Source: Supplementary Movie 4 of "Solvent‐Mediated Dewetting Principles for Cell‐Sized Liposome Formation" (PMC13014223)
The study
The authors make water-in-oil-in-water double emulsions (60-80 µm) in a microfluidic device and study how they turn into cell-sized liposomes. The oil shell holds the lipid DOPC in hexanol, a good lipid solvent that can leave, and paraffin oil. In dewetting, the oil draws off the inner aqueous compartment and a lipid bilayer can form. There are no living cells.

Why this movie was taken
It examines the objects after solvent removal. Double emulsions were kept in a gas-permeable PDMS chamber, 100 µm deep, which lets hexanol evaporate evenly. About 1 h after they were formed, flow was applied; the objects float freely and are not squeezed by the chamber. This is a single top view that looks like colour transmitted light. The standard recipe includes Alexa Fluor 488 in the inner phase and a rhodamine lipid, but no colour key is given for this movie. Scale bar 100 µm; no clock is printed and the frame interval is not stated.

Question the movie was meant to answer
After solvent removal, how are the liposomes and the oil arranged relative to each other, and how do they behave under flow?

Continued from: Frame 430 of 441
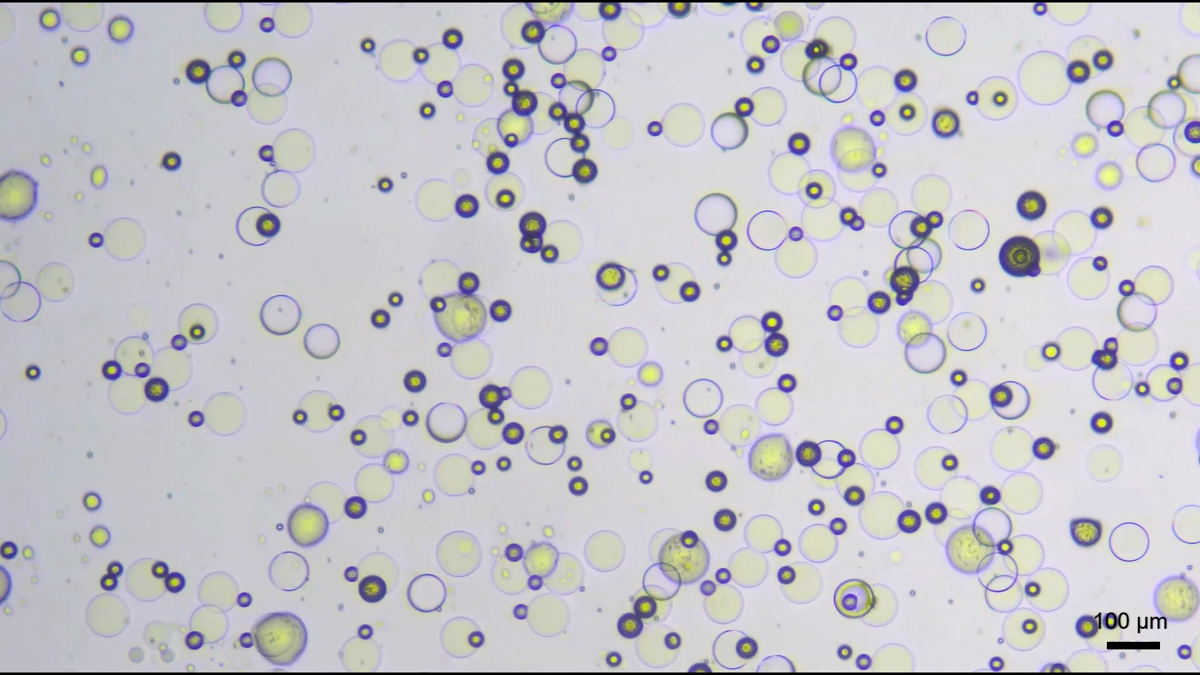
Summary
DOPC-coated aqueous cores began inside hexanol–paraffin oil shells. As hexanol leaves, the oil should retract from the core and the two lipid monolayers should meet as a bilayer. The movie starts about 1 h later, so for most objects it shows products, not dewetting itself. Only frame numbers give timing.

At frame 120, most cores were already pale, thin-rimmed discs about 75 µm across, among compact oil drops and some untinted rings that are probably undewetted double emulsions. After a single jump at frame 121, flow carried them past stuck grainy bodies. Tinted liposomes typically moved about 18-19 µm per frame until about frame 220, 14-16 µm until about 375, and faster again near 406-420. Through the movie many kept one oil drop while overtaking larger, slower drops. One untinted ring bearing a grainy patch turned about once over frames 178-226, stopped at about 228, and then developed a thick inner band that lasted to the end. Most untinted rings passed oil drops without keeping them. No followed liposome visibly ruptured.

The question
The movie answers much of it: most liposomes are partially dewetted, with a residual oil pocket at their side or above or below them, and this flow does not remove it. Of tracked tinted disc-and-drop pairs that touched in projection, 43% (243 of 564) moved together, against about 5% of neighbouring pairs that did not touch. Only 3 of 29 touching pairs with untinted rings did so. Pockets trail more often than they lead (143 against 84 pairs). Pairs pass slower drops and stuck bodies without separating, including over the arrested ring at frames 409–414. Overlap alone misleads: a drop inside an untinted ring at frame 404 kept its distance from a tinted liposome and probably belonged to it. The exact fraction carrying oil, bilayer formation and depth remain unresolved here. In an octanol-based system, partially dewetted vesicles can likewise persist for several days (PMC13102286).

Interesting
Untinted rings persist beside dewetted liposomes. In the study's dewetting movie intact emulsions look the same, and one late ring still turned into a disc with an oil bead, so these are probably emulsions whose dewetting is delayed. Confidence is moderate. Following single rings until a bead appears, with the lipid label imaged, would test this.

The arrested ring changed only after it stopped: its inner band grew over frames 228-261 and stayed. Wall contact may have redistributed its oil shell or started a dewetting that stalled. Confidence is high in the change, low in the cause. Confocal side views of rings brought to rest on treated and untreated walls would separate these.

Many bound pockets swing around their liposomes at nearly constant centre distance. The pocket may slide on a fluid membrane, or the pair may rotate as one body; the turning ring shows that such bodies do rotate. A membrane-bound bead as a fixed reference would decide.

Free drops repeatedly meet, rotate and separate without merging (frames 169–222, 419–430). DOPC monolayers may slow film drainage, though some drops may pass at different depths. Varying DOPC concentration while timing coalescence at one depth would test this.

